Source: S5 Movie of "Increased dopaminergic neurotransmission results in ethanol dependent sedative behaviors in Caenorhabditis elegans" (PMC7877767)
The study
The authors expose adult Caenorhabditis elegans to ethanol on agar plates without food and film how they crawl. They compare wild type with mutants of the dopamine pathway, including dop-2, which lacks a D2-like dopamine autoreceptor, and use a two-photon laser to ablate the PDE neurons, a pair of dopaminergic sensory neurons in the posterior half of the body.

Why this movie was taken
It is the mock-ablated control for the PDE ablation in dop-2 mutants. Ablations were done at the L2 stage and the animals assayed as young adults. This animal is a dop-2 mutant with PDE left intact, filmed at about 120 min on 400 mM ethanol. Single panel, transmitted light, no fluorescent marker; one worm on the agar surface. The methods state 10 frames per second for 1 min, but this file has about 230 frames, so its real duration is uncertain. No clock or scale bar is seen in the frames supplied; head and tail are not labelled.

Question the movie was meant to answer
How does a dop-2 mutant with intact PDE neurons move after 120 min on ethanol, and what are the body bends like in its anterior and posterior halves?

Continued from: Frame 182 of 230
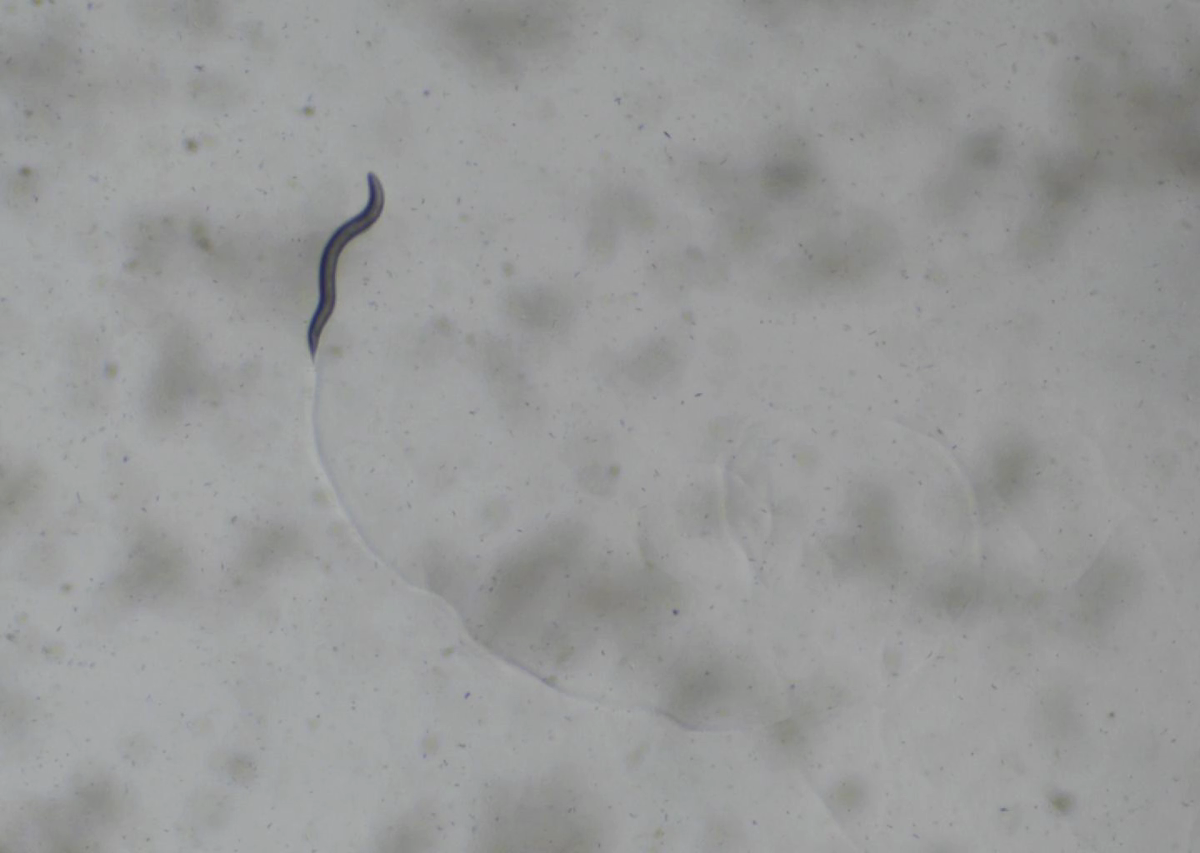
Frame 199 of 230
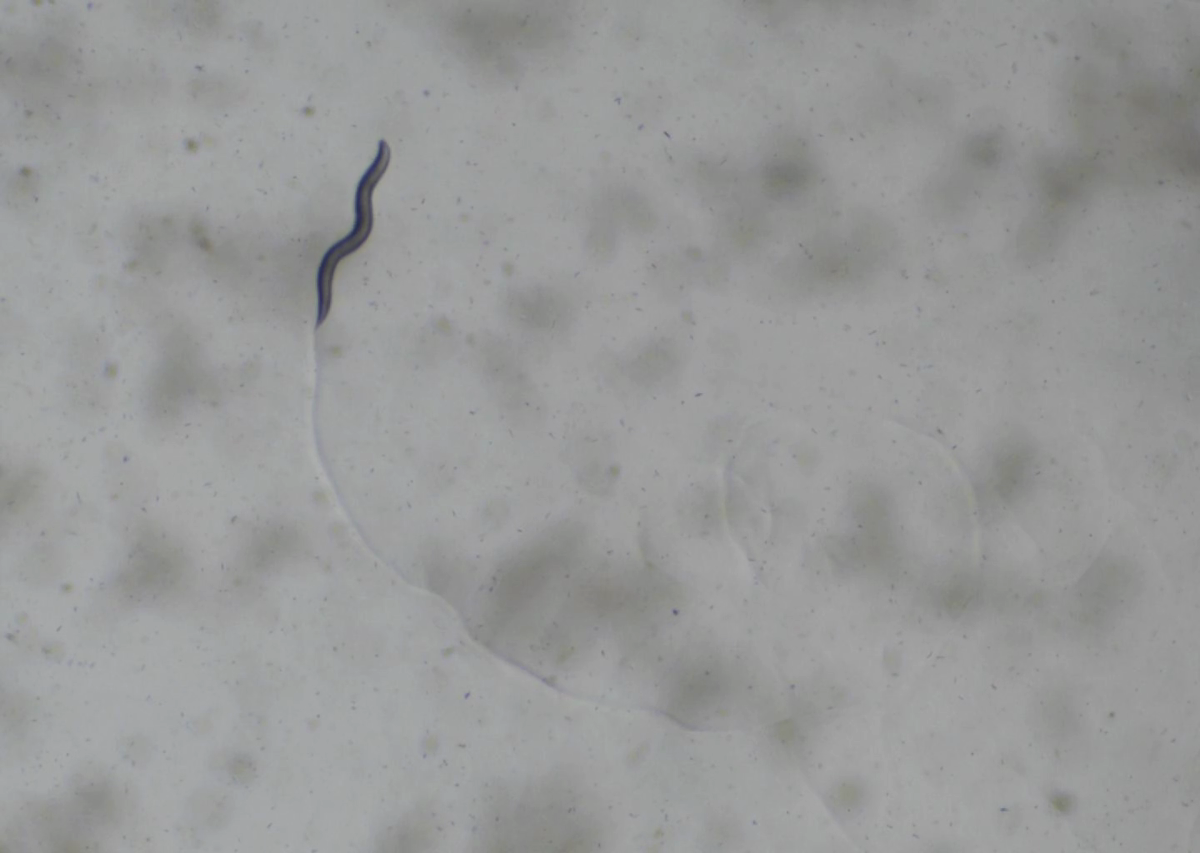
The head motor circuit cuts its next stroke short. The head unbends from its strong bend, crosses into a brief hook on the other side lasting about half as long as the stroke before, straightens, and by the end tips slightly back. That short crossing leaves only a shallow new neck bend, so quick switching probably gives muscle little time to shorten.

Deeper bends formed earlier are relayed well. The previous neck bend passes into the anterior midbody and keeps its shape, while the opposite bend enters the posterior half and becomes more distinct, with another clear curve just ahead of the tail. Posterior motor neurons and muscle can thus still hold clear bends.

The tail advances about a sixth of a body length, the fastest travel per frame so far. The bend entering the posterior half hardly shifts on the agar and the bend ahead of it slips more. The body is therefore mostly threading through its bends, again supporting intermittent slip. How much PDE contributes remains unknown without the ablated animal.

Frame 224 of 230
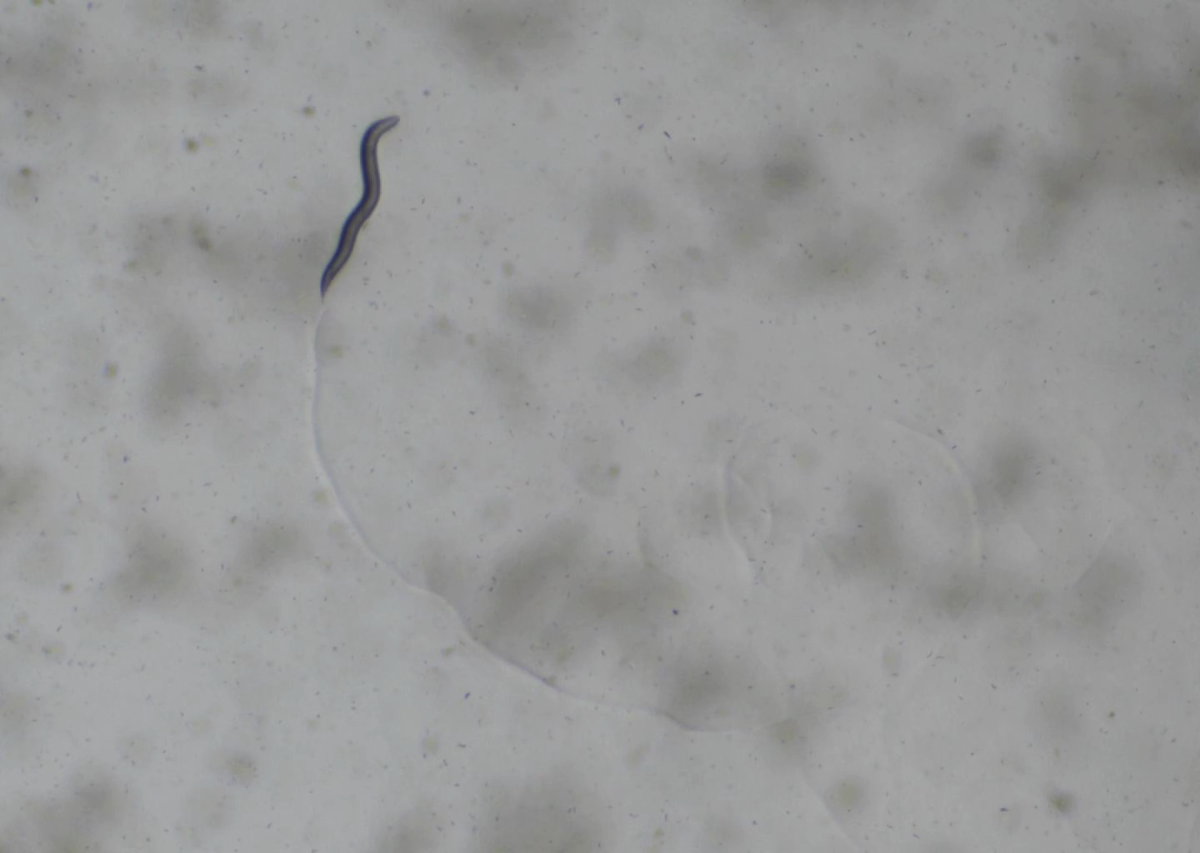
The head motor circuit now drives hard strokes to both sides: the slight tilt deepens into a sharp hook, then the head unbends, crosses and hooks the other way about as strongly. Each stroke takes about half the interval, longer than the short one before it, and the deep hook leaves a deep neck bend, which fits the idea that muscle needs time to shorten. On both strokes the head eases partly before bending again to the same side.

The posterior half first carries one of the deepest hind bends so far, then loses its clear bends. The deep one runs out at the tail, while the midbody bend and the shallow one following it flatten as they move back, leaving the hind body almost straight. The shallow bend fits weak input from the head, but the distinct midbody bend also fades, so posterior drive or relay probably falters at times even with PDE intact.

The tail still gains about a sixth of a body length, mostly early, while the new neck bend slips back about a quarter.

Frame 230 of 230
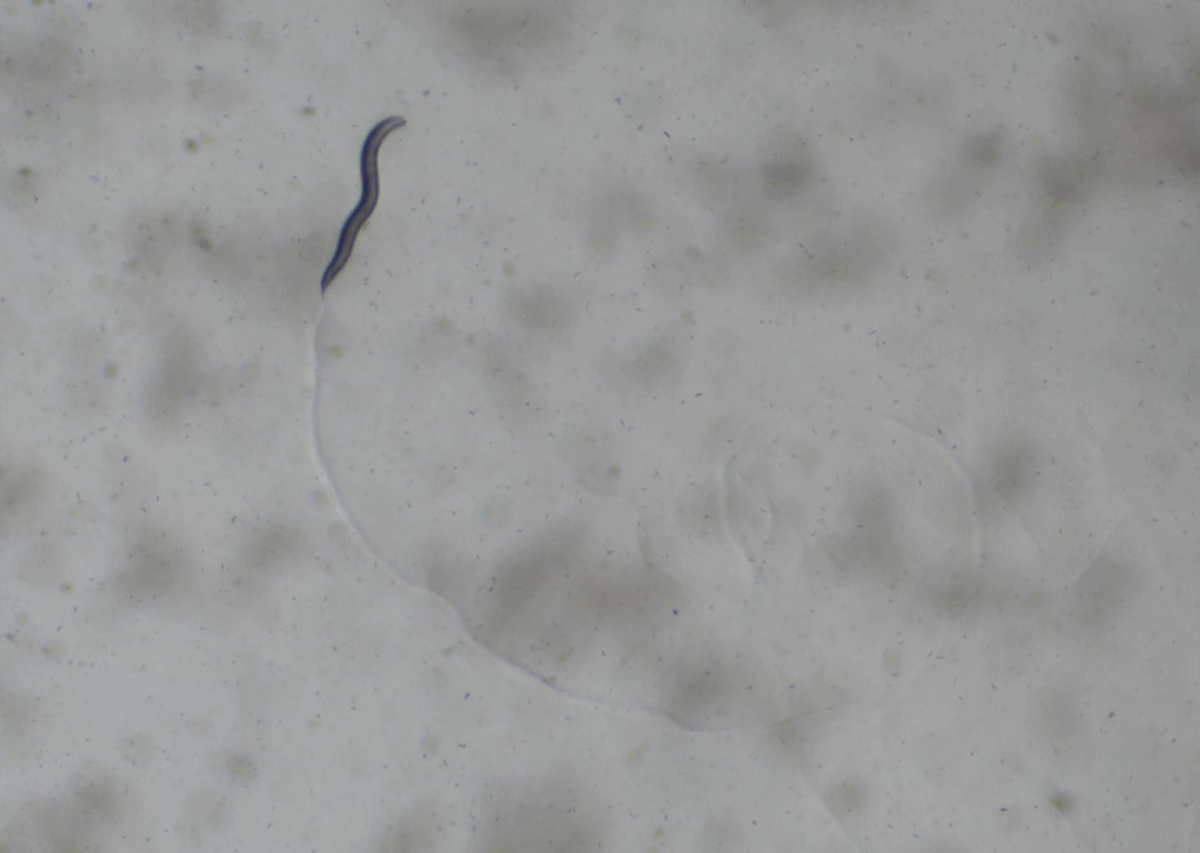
The head motor circuit makes a small, fast correction that the body does not follow. The head unbends from its hook until it is nearly straight, then hooks back to the same side without crossing over, all within about half the time of a recent stroke. Similar partial easing and re-hooking occurred within several earlier strokes. In other work, SMD head motor neurons drive quick head casts nested within the slower body wave (PMC7014571); this is perhaps one, although it could equally be an interrupted stroke.

The neck bend broadens and slips back slightly, the hind body stays almost straight, and the tail hardly advances. A brief head movement therefore gives little propulsion.

Over the whole movie, this *dop-2* mutant with PDE intact keeps crawling forward on ethanol, with a fairly steady head rhythm of about 27 frames, strong but unevenly timed anterior strokes, and shallower posterior bends that only intermittently hold a clear curve. Whether PDE dopamine sets that posterior weakness needs the ablated animal for comparison.

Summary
On agar, a worm crawls because motor neurons alternately contract dorsal and ventral muscle, starting a bend at the head and relaying it backward, partly by proprioception. Dopamine tunes this rhythm, and DOP-2 is thought to limit its release. This *dop-2* mutant, with PDE intact and after about two hours on ethanol, crawled forward throughout, and its tail advanced about one body length in some eight head cycles.

Times are frame numbers because the real duration is uncertain. The head kept a fairly steady rhythm of about 27 frames per cycle, although single strokes lasted from 8 to 19 frames. From 1 to 88 the tail gained only about a quarter of a body length: shallow bends slid backward on the agar and flattened on the way. From 88 to 135 strong bends reached the neck and midbody, the body took on an S-shape, and progress per frame doubled. From 135 to 199 bends often reached the posterior half and travel rose further, fastest at 182–199, although some slip persisted. From 199 to 224 posterior bends faded after one last deep one, while the head struck hard to both sides. By 230 a small, fast head movement had added little propulsion.

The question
The movie answers the descriptive question clearly for this one animal. It crawls forward with a steady head rhythm but poor traction, gaining under a tenth of a body length per cycle at first and about a fifth later, and it shows no reversal or paralysis. Its anterior half makes distinct, often deep bends to both sides (frames 125, 135, 209, 224). Its posterior half bends on average about half as strongly as the anterior and is sometimes nearly straight (72–80, 224–230), yet it can carry a clear bend (164–180, 197–203). Posterior drive or relay is therefore weak on average but not lost.

In the study's other movies, the posterior half bent about two-thirds as strongly as the anterior in two wild types (one of them mock-ablated), and nearly as strongly in a PDE-ablated *dop-2* animal. An intact *dop-2* animal bent weakly all along its body. This fits a role for PDE dopamine in the shallow posterior, but each is a single animal. The movie alone cannot show what PDE, *dop-2* or ethanol contributes; that needs many animals and ethanol-free controls.

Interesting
1. Crawling speeds up: tail travel per frame doubles after about frame 88 and later nearly triples, while the rhythm stays the same and bends deepen. The worm therefore gains more per wave, so better grip on the agar is likelier than a faster rhythm. I am sure of the change, less so of the cause. Tracking curvature, slip and speed in many worms, on agar of different stiffness, would test it.

2. The path turns once by about 20–25 degrees, mainly around 98–117, while the head holds one bend toward the new direction for about 19 frames; afterwards it stays fairly straight. The older groove curves the same way. This looks like steering by a prolonged stroke, though a lasting dorsal–ventral bias could add to it. The timing is clear; the cause is a guess. Scoring the vulval side and many turns would separate them.

3. The head unbends and re-hooks without crossing over at the end (224–230), and shorter versions occur within several earlier strokes. These may be head casts nested in the body wave, a behaviour driven by SMD neurons in other work (PMC7014571). My confidence is moderate that they happen and low on the cause. Calcium imaging or silencing of SMD, with and without ethanol, would test it.

